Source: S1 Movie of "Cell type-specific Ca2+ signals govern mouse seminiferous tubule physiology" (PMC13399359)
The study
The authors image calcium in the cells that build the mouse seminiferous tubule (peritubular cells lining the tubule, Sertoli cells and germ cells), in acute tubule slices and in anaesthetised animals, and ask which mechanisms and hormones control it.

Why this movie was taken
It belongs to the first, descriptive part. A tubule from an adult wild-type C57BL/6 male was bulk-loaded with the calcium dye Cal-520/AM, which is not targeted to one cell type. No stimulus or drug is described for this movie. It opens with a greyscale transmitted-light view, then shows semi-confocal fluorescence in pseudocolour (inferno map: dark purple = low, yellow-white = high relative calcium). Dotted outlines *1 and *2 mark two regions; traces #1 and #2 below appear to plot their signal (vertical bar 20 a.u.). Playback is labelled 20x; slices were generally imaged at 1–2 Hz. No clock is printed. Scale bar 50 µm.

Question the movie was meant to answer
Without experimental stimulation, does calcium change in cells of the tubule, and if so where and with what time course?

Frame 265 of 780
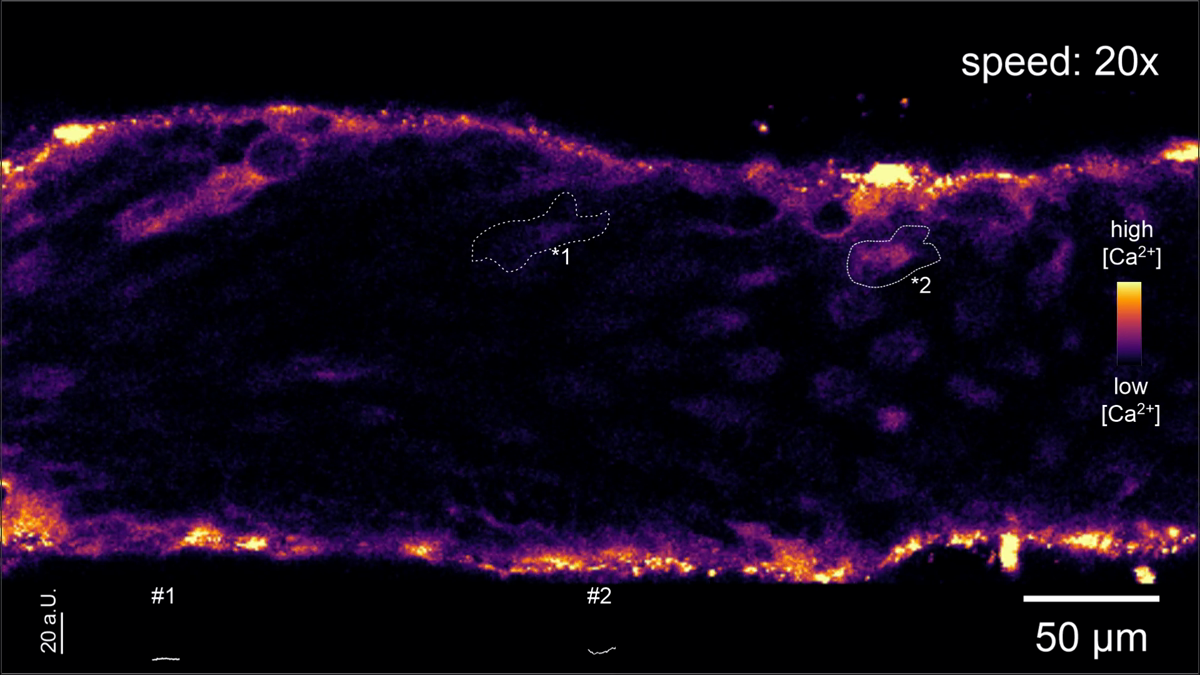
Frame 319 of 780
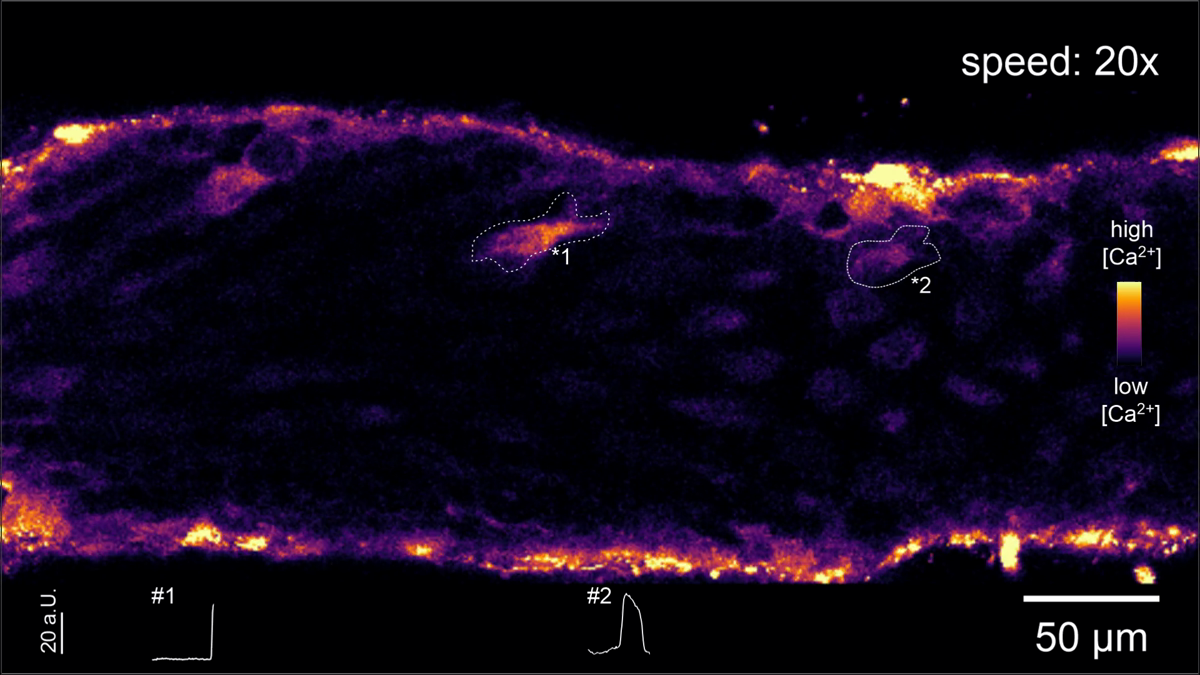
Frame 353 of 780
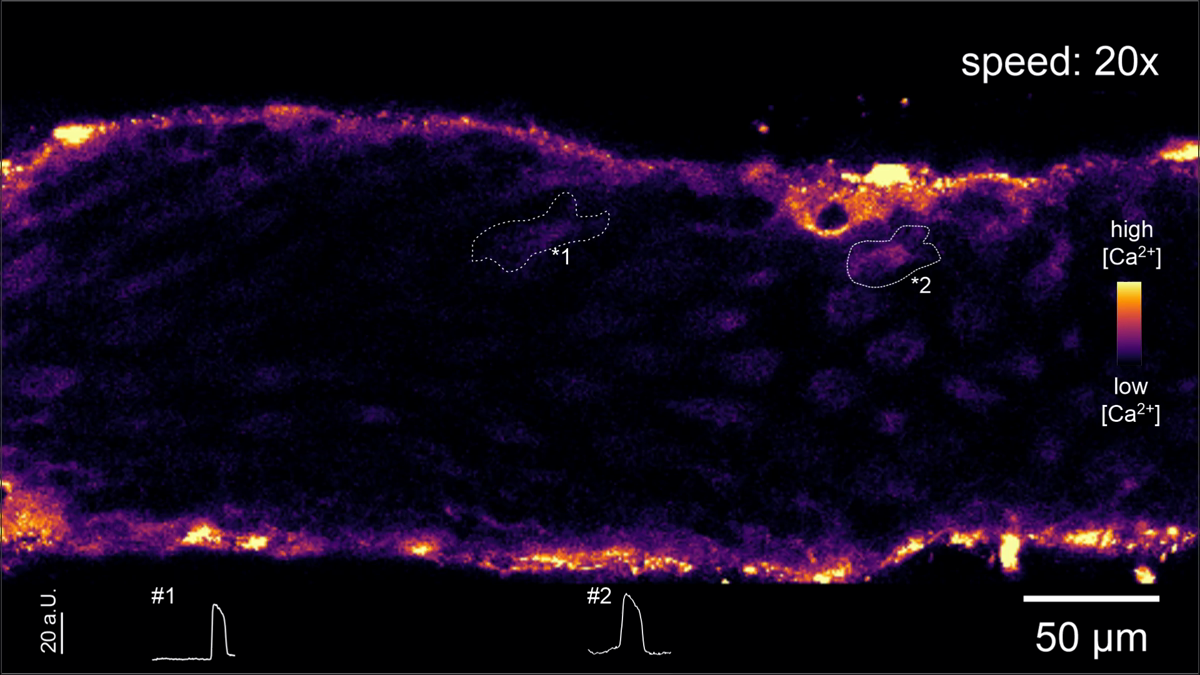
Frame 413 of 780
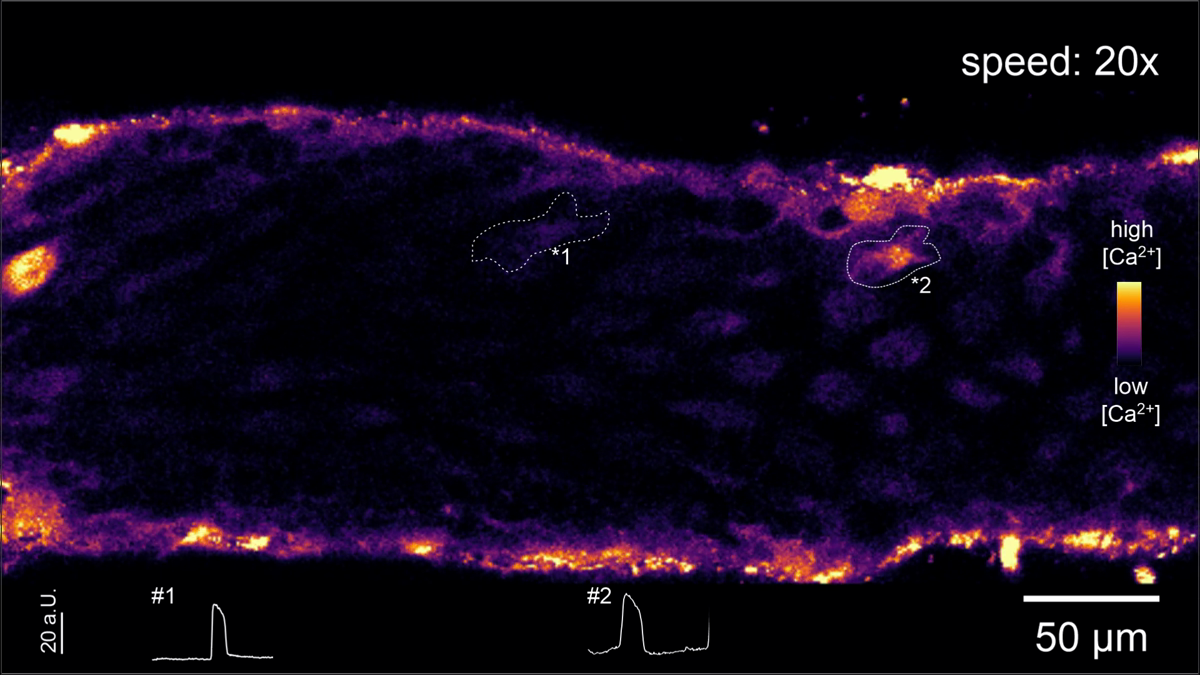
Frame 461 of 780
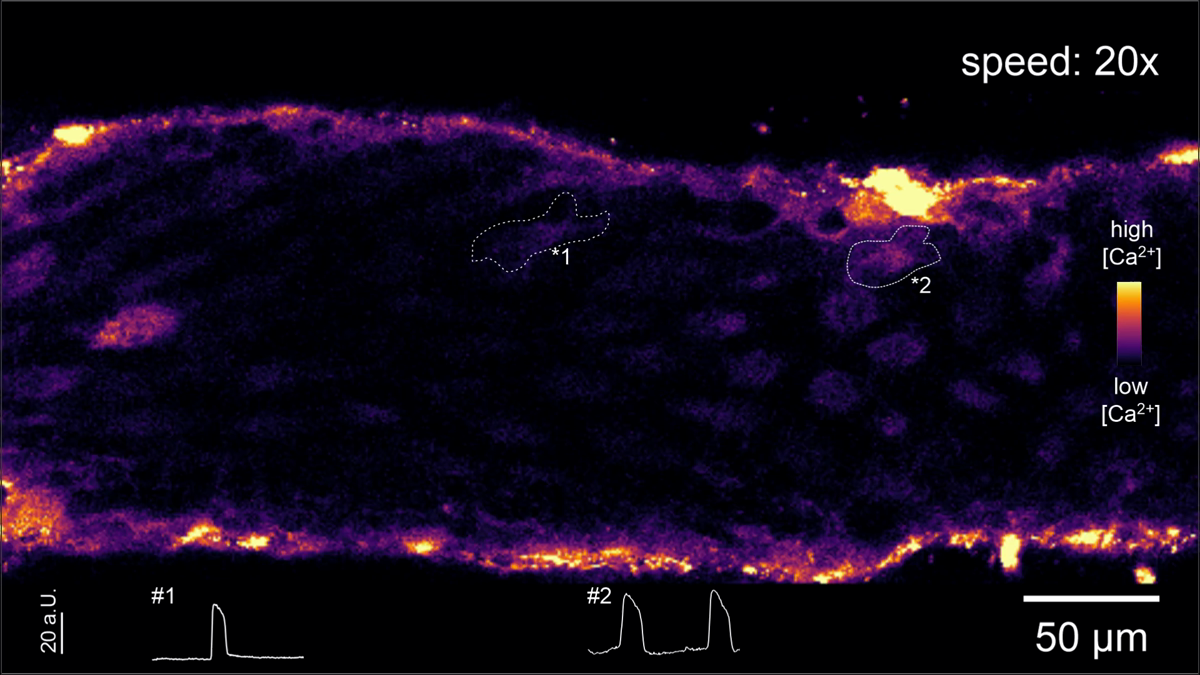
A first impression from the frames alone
A local hotspot where neighbouring compartments take turns firing around a chronically bright clump. Seen: *2 is high at 286, the patch between *2 and the clump saturates at 308, the cytoplasm around the dark profile lights at 352, a separate compact patch toward *2 saturates at 374, *2 refires at 413, and the first patch saturates again at 461-483. The notes judged *2 and one patch as a pair and found weak coupling. Taken as a group of four sites, the order could be a slow relay around a niche, with delays of about 10-40 s. After *2's third event (593) the patch did not follow, so any link is unreliable. Inference: a damaged or heavily loaded cell leaking ATP, shared Sertoli cytoplasm, or several independent excitable cells could all give this cluster.

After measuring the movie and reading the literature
Neighbouring testis-tubule flashes show no detectable relay
In one mouse testis tubule, three neighbouring patches near a bright spot flashed with calcium six times in all, in an order no more regular than chance, and groups at least as busy were found farther from the labelled bright spots.

The tests that would settle the cause (blocking ATP or gap junctions, a dead-cell dye, a Sertoli marker) cannot be run on this movie, so only timing and place are judged here. The flashes beneath the bright wall clump are real. The relay read into them finds no support.

There are six events. Region *2 fires at frames 277, 415 and 585; the patch between it and the clump (A) at 289 and 459; the cytoplasm around the dark round profile (B) at 353, with the compact patch facing *2 (C) at 355. B and C start one decoded frame apart and end together, like one territory crossed by a fast sweep, resembling the Sertoli waves of Fig 6. That is a single event. So there are probably three units, not four. *2 and A repeat their shapes (0.86-0.94) and the units barely overlap (0-0.18), as neighbouring cells would. Which cells they are is inference.

Is the order meaningful? A follows 2 of 3 *2 events, after 12 and 44 frames; nothing follows the third. Random timing does as well in 6-11% of trials, before allowing for picking this cluster by eye. Across 31 interior sites and 49 events, neighbours follow each other 19 times against 18.4 expected. A strong artificial relay is detected (p = 0.008); a weak or local one would be missed. In the Sertoli slice movie 0 of 4 settings show an excess; in the in vivo movie 1 of 4 does (p = 0.002, uncorrected), which I suspect is methodological but did not prove.

Does the clump matter? An upper-left group has 6-7 sites within 40 um at 67-89 um from any listed clump, against 3-4 at the suspected cluster. Crowding and distance to clumps are uncorrelated (p = 0.44, 28 sites; two sites were omitted by mistake, and neither favours the clump). Against this reading, site density is higher within 30 um of clumps (979 vs 415-490 per square mm), though from seven sites and without more events per area, and *2 and A fire repeatedly while most sites of the far group fire once.

The source paper already describes sporadic, seemingly random activity in this movie, hotspots of active Sertoli cells and little correlation among transient signals in vivo. Only the null check of this cluster is added. Six events cannot exclude weak coupling; the plain reading is sporadic activity in adjacent territories without detectable coordination.

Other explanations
(1) Slow relay or weak coupling from *2 to A, about 12%. For: A follows 2 of 3 *2 events, P 0.06-0.11 before selection. Against: unequal lags (12, 44), no follower to the third, no excess across 31 sites. Mechanism (ATP, gap junctions) untested.
(2) A damaged or overloaded cell at the clump driving neighbours, about 7%. For: clump chronically at the display ceiling; depth-matched site density 979 per square mm within 30 um of clumps vs 415-490 beyond, but only 7 sites. Against: event density is not higher (1119 vs 415, 1168 and 1306 at increasing distance), crowding does not track clumps. Other clumps are mixed: interior sites near the upper-left clump have 2 other sites within 40 um, whereas (217,519) and (957,508), 10 and 25 um from clumps, have none. Damage itself is untested.
(3) One cell shared by all three units, about 4%. Against: near-disjoint footprints, separate timing. For B plus C alone, one cell is likely (1 event).
(4) Movement, focus or display artefact, about 2%. Steps are abrupt, local and repeat in shape for *2 and A; drift is slow.

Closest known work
PMC13399359 (source, opened) is nearest: sporadic transients, clusters of active cells, transient signals lacking orchestration. What differs: its pair correlations are in vivo and not a lagged order test, and it does not analyse this cluster. What is left as new is only a null check of one cluster. PMC7840184 (opened, passages only): ATP-driven calcium and contraction of peritubular cells in slices; a different cell type, no relay between interior compartments in the passages read. PMC9037061 (not opened, search abstract only): purinergic signalling review, makes ATP plausible but does not test it here. The source's ref 31 (synchronous and asynchronous germ-cell oscillations) was seen only as cited there.

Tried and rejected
The first event detector merged A's event at 289 into *2's at 277, so the first neighbour test missed that pair; redone with time-splitting (*2 275/415/585, A 289/459, BC 353). Near/far density gave more sites, not more events, near clumps, from 7 sites. The crowding table in a check was copied by hand from a check and omitted (781,549) and (1102,496); their effect was worked out by hand, the correlation not rerun. Turn-taking was not significant (P = 0.35). Absolute time is unknown: frame rate not given, only every second frame decoded.

